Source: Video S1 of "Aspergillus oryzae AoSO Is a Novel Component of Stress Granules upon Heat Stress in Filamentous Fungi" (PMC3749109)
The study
Stress granules are cytoplasmic messenger RNA-protein assemblies known from stressed yeast and mammalian cells. The authors expose living A. oryzae hyphae to several stresses and use fluorescent fusion proteins to ask whether such granules occur in this fungus, and where.

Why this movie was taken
It belongs to the basic description of how cells respond to oxidative stress. The cells express AoPab1-EGFP (from the amyB promoter), the fungal version of yeast poly(A)-binding protein Pab1p, used as the stress granule marker; brightness shows where this protein is. Conidia were grown in CD+Met medium at 30°C for 18 h, then the medium was replaced with medium containing 2 mM H2O2. One grey-scale panel, confocal, single focal plane, 100x objective, 32 frames 550 ms apart (about 17 s in all), played at 5 frames/s. The time between adding H2O2 and the first frame is not given. No clock or scale bar is visible in the frames examined.

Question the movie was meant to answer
How is AoPab1-EGFP distributed in the cell during oxidative stress, and does that distribution change over the recording, and if so how?

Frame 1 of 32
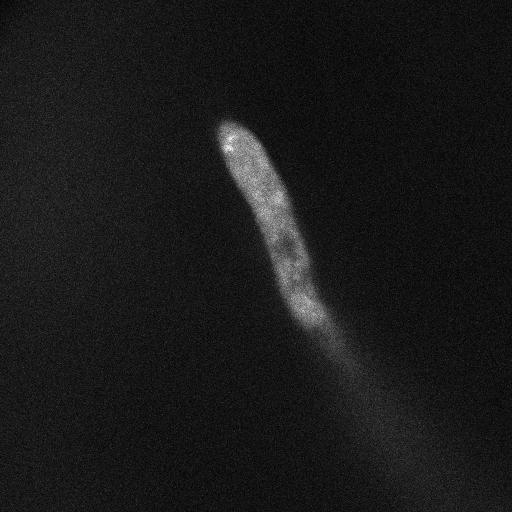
This is the growing end of an *A. oryzae* hypha, a tube that extends only at its tip, where secretory vesicles deliver wall and membrane. Its cytoplasm carries mRNAs whose poly(A) tails are bound by AoPab1, a protein that normally supports translation and mRNA stability. In yeast and mammalian cells, stress that blocks translation initiation releases mRNAs from ribosomes, and they condense with Pab1 and other proteins into stress granules, which exchange material with the cytosol. The experiment asks whether H2O2 drives AoPab1 into such assemblies here, where they sit, and whether they move or change within seconds.

The hypha has already met H2O2, and its AoPab1-EGFP is in two states. Most remains dispersed through the cytoplasm, while a small share is concentrated in a few bright foci, at least two and nearly touching, just behind the apex and toward one flank. That fits stress granules at the hyphal tip, although one marker cannot prove their identity, and no unstressed frame shows that H2O2 caused them. Farther back, a dim patch that partly excludes AoPab1 is probably a vacuole or nucleus. The fading beyond it reflects the hypha leaving the focal plane, so foci there could be missed.

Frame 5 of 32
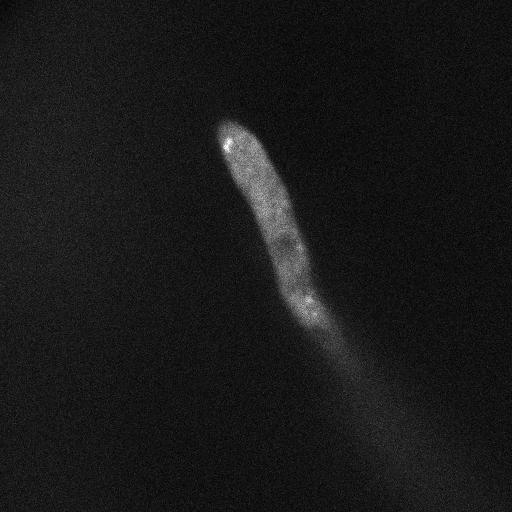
AoPab1 assemblies stay held at the hyphal tip for these 2 s or so while shifting against one another and brightening. The foci keep to the same flank just behind the apex, going from two separate spots to one short, elongated body, and their excess over the dispersed pool more than doubles. Rapid recruitment would do this, but closer packing and movement into the thin focal plane are simpler, so neither growth nor fusion is established. Freely diffusing particles this small would probably have wandered farther, which hints at tethering or crowding near the apex.

AoPab1 also gathers in fainter spots farther back, so the tip is the main site rather than the only one. One, ahead of the dim patch and near the flank opposite the tip foci, is clear early on, then slips back by about a quarter of the hypha's width and fades. Others flicker beside the dim patch, and two now stand out where the hypha begins to leave focus. They are probably small particles crossing the focal plane, since assembly and dissolution within half a second seem less likely. Most AoPab1 remains dispersed.

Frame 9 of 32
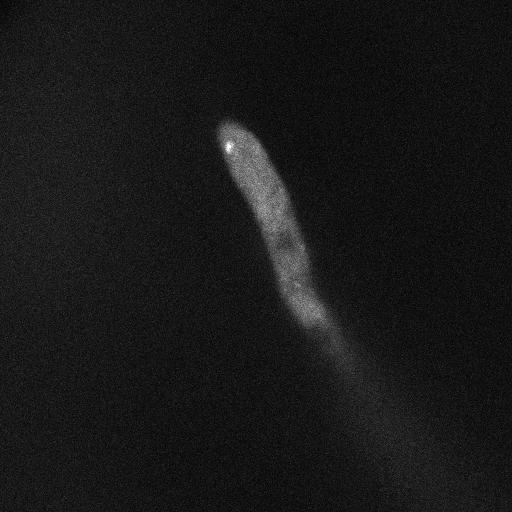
The tip assembly of AoPab1 persists for another 2.2 s and draws into one compact body, while the weaker particles behind it are seen only in part of the interval. At the apex the bright material stays on the same flank. It is two-lobed at first, then tightens into one compact spot over the last two frames. The lobes may have packed together, or one may have slipped above or below the focal plane; fusion would need the spot to stay single.

Farther back, one particle beside the dim patch and one near where the hypha leaves focus each hold their place for at least two successive frames, so they are unlikely to be noise. The second is then lost, while the first weakens to a trace at the same place. Exit from the thin optical section explains this more simply than disassembly, so their disappearance does not show that they are more mobile than the tip assembly. The dim patch stays put, and most AoPab1 remains dispersed, with no visible net build-up of granules.

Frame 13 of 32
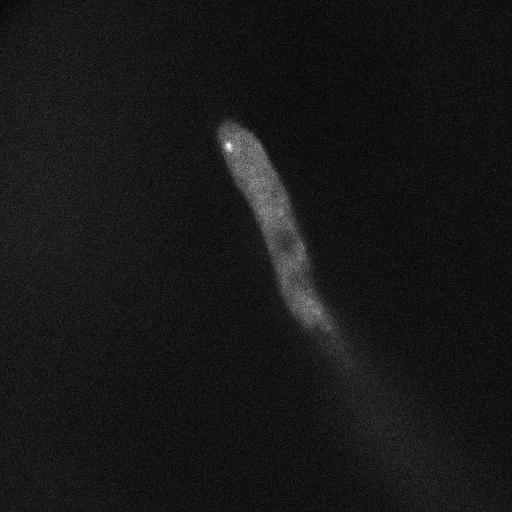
The AoPab1 assembly at the tip now behaves as one unit. It has stayed a single compact spot on the same flank for another 2.2 s, changing only slightly in outline. That persistence makes a chance alignment of two separate particles less likely and close packing or fusion more likely, though a partner lying outside the focal plane is still possible. Its steady position again suggests that something near the apex holds it, perhaps cortex, cytoskeleton or dense cytoplasm. The hypha does not visibly extend, as expected over so short a time, so this interval cannot show whether the assembly would follow a growing tip.

Behind it, small AoPab1 particles still come and go: one near where the hypha leaves focus, then one ahead of the dim patch and another farther back, all faint or gone by now. None can be traced into the tip spot, so there is no sign that they feed it. The dim patch looks rounder, consistent with an organelle excluding AoPab1.

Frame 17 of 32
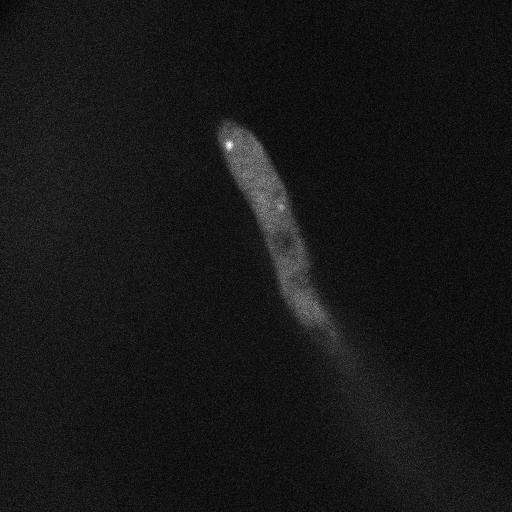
A second AoPab1 particle now stays put, so confinement is not unique to the tip. It lies ahead of the dim patch and near the flank opposite the tip assembly, where fainter spots have been seen before. It brightens about halfway through this 2.2 s interval, then stays almost in place for three successive frames, brightest in the last. It probably drifted into the focal plane from just above or below. Local condensation of AoPab1 cannot be ruled out, but would have to be fast. Crowded cytoplasm or the cortex could hold it there.

The tip assembly remains a single spot, briefly less regular and then compact and round again, which further favours a closely packed or fused body. A speck where the hypha leaves focus comes and goes as before, and most AoPab1 is still dispersed.

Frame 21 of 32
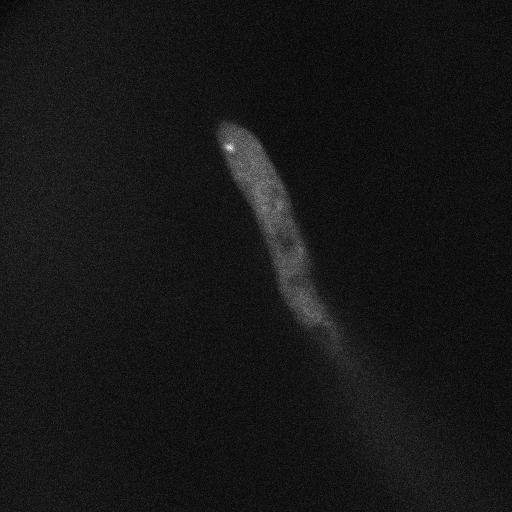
The AoPab1 particle ahead of the dim patch stays in its place near the flank but fades over this 2.2 s. It is still distinct one frame later, then weakens until only a faint trace remains, without visibly travelling along the hypha. Slow drift out of the focal plane explains this most simply, since nearby cytoplasm does not brighten as if the particle were releasing its protein. Gradual disassembly remains possible, because a small amount of freed AoPab1 would be invisible against the dispersed pool. Its confinement along the hypha therefore says little about movement in depth.

The tip assembly outlasts it, still one spot on the same flank. It ends slightly drawn out across the hypha, so it may be a flexible body or closely packed particles turning relative to the focal plane; complete fusion into one rounded granule is not established. A faint spot appears beside the dim patch in the last frame, too briefly to interpret. The cell shows no net gain of granules, and most AoPab1 remains dispersed.

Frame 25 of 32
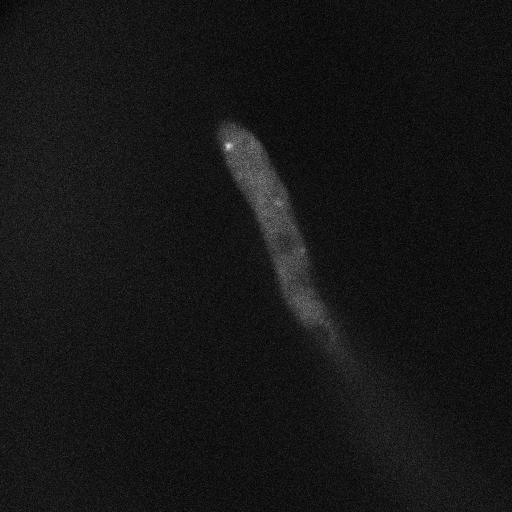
The AoPab1 particle ahead of the dim patch is bright again within one frame, so its earlier fading was probably movement in depth rather than disassembly. It reappears closer to the tip by roughly a sixth of the hypha's width, holds there for three frames, then weakens in the last but is still visible. A particle held loosely near the flank, wandering a little along the hypha and bobbing through the thin optical section, would do this. Dissolving and re-forming within about half a second is less likely, but the shift means that a second particle arriving there cannot be excluded.

The tip assembly stays a single spot on its flank. It starts drawn out across the hypha, then becomes compact and nearly round, so the elongation was temporary, consistent with a body turning or closely packed parts shifting. The faint spot beside the dim patch is lost and then reappears near the same place in the last frame, perhaps another locally held particle. AoPab1 shows no lasting redistribution, and most remains dispersed.

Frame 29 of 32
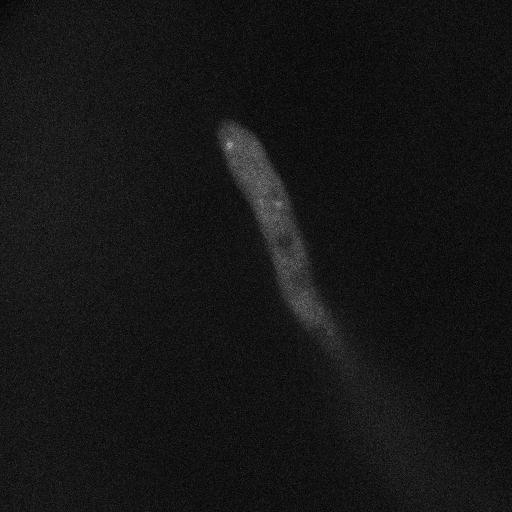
The tip assembly of AoPab1 dims through this 2.2 s interval, the first sustained loss of signal there. It weakens within one frame, recovers only partly and ends with about half its earlier excess over the dispersed pool, still single and on its flank. Bleaching common to the whole cell does not explain this, because the pool loses only a few percent meanwhile. A move out of the focal plane is the simplest cause; partial disassembly or loss of a small part remains possible.

The AoPab1 particle ahead of the dim patch fades and returns a second time at nearly the same place, which strengthens the case for one locally held particle moving in depth. It is almost lost after one frame, faint in the next, distinct half a second later, then weaker again. Particles exchanging there remain possible. A fainter speck across the hypha at the same level is clearest in the first two frames and still just visible at the end, possibly another such particle. The spot beside the dim patch is not distinct. Most AoPab1 remains dispersed, with no sign that the rear particles travel toward the tip.

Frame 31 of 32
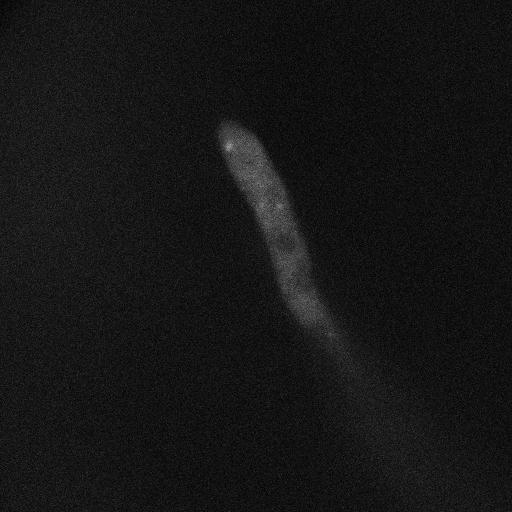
The AoPab1 assembly at the tip persists for another 1.1 s but stays dim, about half as strong relative to the dispersed pool as it was some 3 s ago. It is weakest and slightly drawn out along its flank at first, then a little clearer. A lasting shift in depth is still the simplest explanation, but partial loss of AoPab1 from the assembly cannot be excluded from one focal plane. The particle ahead of the dim patch fades for one frame and returns in place a third time, and the fainter speck across from it is again just visible at the same level, which supports local holding of both. A speck also shows where the hypha leaves focus, too briefly to interpret.

Over about 16.5 s, then, this H2O2-treated hypha keeps one AoPab1 assembly near its apex, brightening early and dimming late, with smaller particles farther back and a large dispersed pool. The pool signal has halved steadily along the cell, as bleaching would cause, and does not reappear in new granules. There is local jostling but no visible directed transport or net build-up. Molecular exchange between the foci and the cytosol could continue unseen; photobleaching recovery would be needed to test it.

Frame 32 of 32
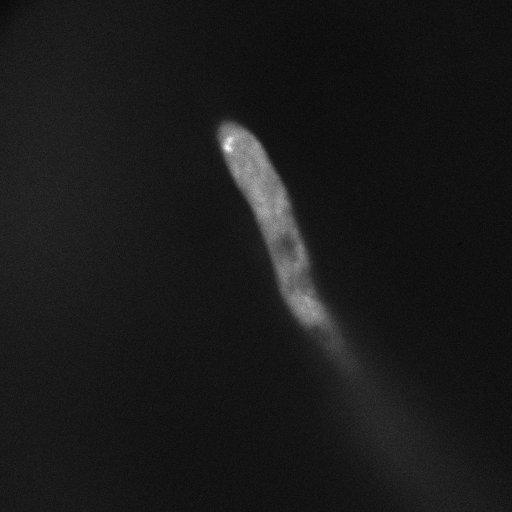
The hypha has not responded with more AoPab1 here: this frame is an average of the first seven frames, slightly brightened, and adds no new time point. The apparent half-second jump along the whole visible cell, far faster than translation and EGFP maturation allow, only restores the level before bleaching.

The average still shows where AoPab1 stayed during the first 3.3 s. The tip assembly appears as a curved, two-part body because the jostling foci are superimposed, so its shape says nothing about late splitting or fusion. It does show that the bright material kept to one small region of the flank throughout that time. The dim patch excludes AoPab1 clearly, and a shallower dim zone lies behind it, so both are stable over those seconds and probably organelles. The small particles ahead of the patch are smeared out, as expected of particles that moved or were in focus only briefly, which cannot be read as dissolution. The late state of the cell is the one at 16.5 s, with a dim but persistent tip assembly.

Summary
In this hypha, AoPab1 binds mRNA poly(A) tails. In yeast and mammalian cells, stress that blocks translation initiation lets such mRNAs condense with Pab1 into stress granules. Here, in H2O2, most AoPab1 stays dispersed, while a small share forms foci just behind the apex on one flank, already present at 0 s. Two adjoining foci jostle, brighten more than twofold relative to the dispersed pool by about 3 s, and appear as one compact spot by about 4 s. That spot keeps its place to 16.5 s, moving only about a tenth of the hypha's width, but from about 13.7 s it dims to around half its strength relative to the pool. Entry into and exit from the focal plane explain both changes most simply. Smaller particles farther back come and go. One ahead of the dim, AoPab1-excluding organelle is seen in the first second or so and again, clearly, from about 8 s, repeatedly fading and returning within a quarter of the hypha's width. The dispersed signal halves steadily, most simply by bleaching. The last frame is an average of the first seven, not a response. No tip extension is visible.

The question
The movie answers partly. During H2O2 exposure, AoPab1 is mostly dispersed, with its brightest assembly near the hyphal tip (frames 1, 9, 21, 29) and smaller particles behind (frames 2, 17, 23, 28). Over 16.5 s this arrangement is stable. Foci shift locally and small particles appear and disappear, but there is no net build-up or directed transport. The change from two foci to one (frames 1 and 9) may be packing, fusion or movement in depth. The late dimming of the tip assembly (frames 26 to 31) may be defocus or partial loss; a single plane cannot separate them. Frame 32 carries no later information. Without an unstressed control, a second marker or a known H2O2 start time, the movie cannot show that stress caused the foci or when they formed.

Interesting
1. The tip assembly keeps to one flank just behind the apex. It may be tethered to the cortex or cytoskeleton, or trapped in crowded cytoplasm. Any hold may be temporary: in another H2O2-treated hypha from this study (Video S2), the tip granule stays near the apex for about 10 s and then moves several hypha widths back within the next 45 s. Persistence here is certain; tethering is moderately likely. Depolymerise microtubules or actin separately and track the assembly in 3D, including in growing tips.

2. The tip assembly looks like two parts (frame 4), then one compact spot (frame 9), brightening and later dimming. It may be a cluster of packed granules rather than one fluid droplet. Confidence is low, because focus could explain it. Super-resolution or fast 3D imaging would separate the parts and test whether the late dimming is loss of AoPab1; photobleaching half the body would test internal mixing.

3. One rear particle repeatedly returns to the same stretch of flank (frames 2, 17, 23, 28), and a fainter speck lies across the hypha at the same level (frames 26 to 31). Both may be held at the cortex or around an unseen organelle. Local holding is moderately likely; the pairing, and whether it is always the same particle, are uncertain. Combine fast z-stacks with nuclear, vacuolar and membrane markers across many hyphae.

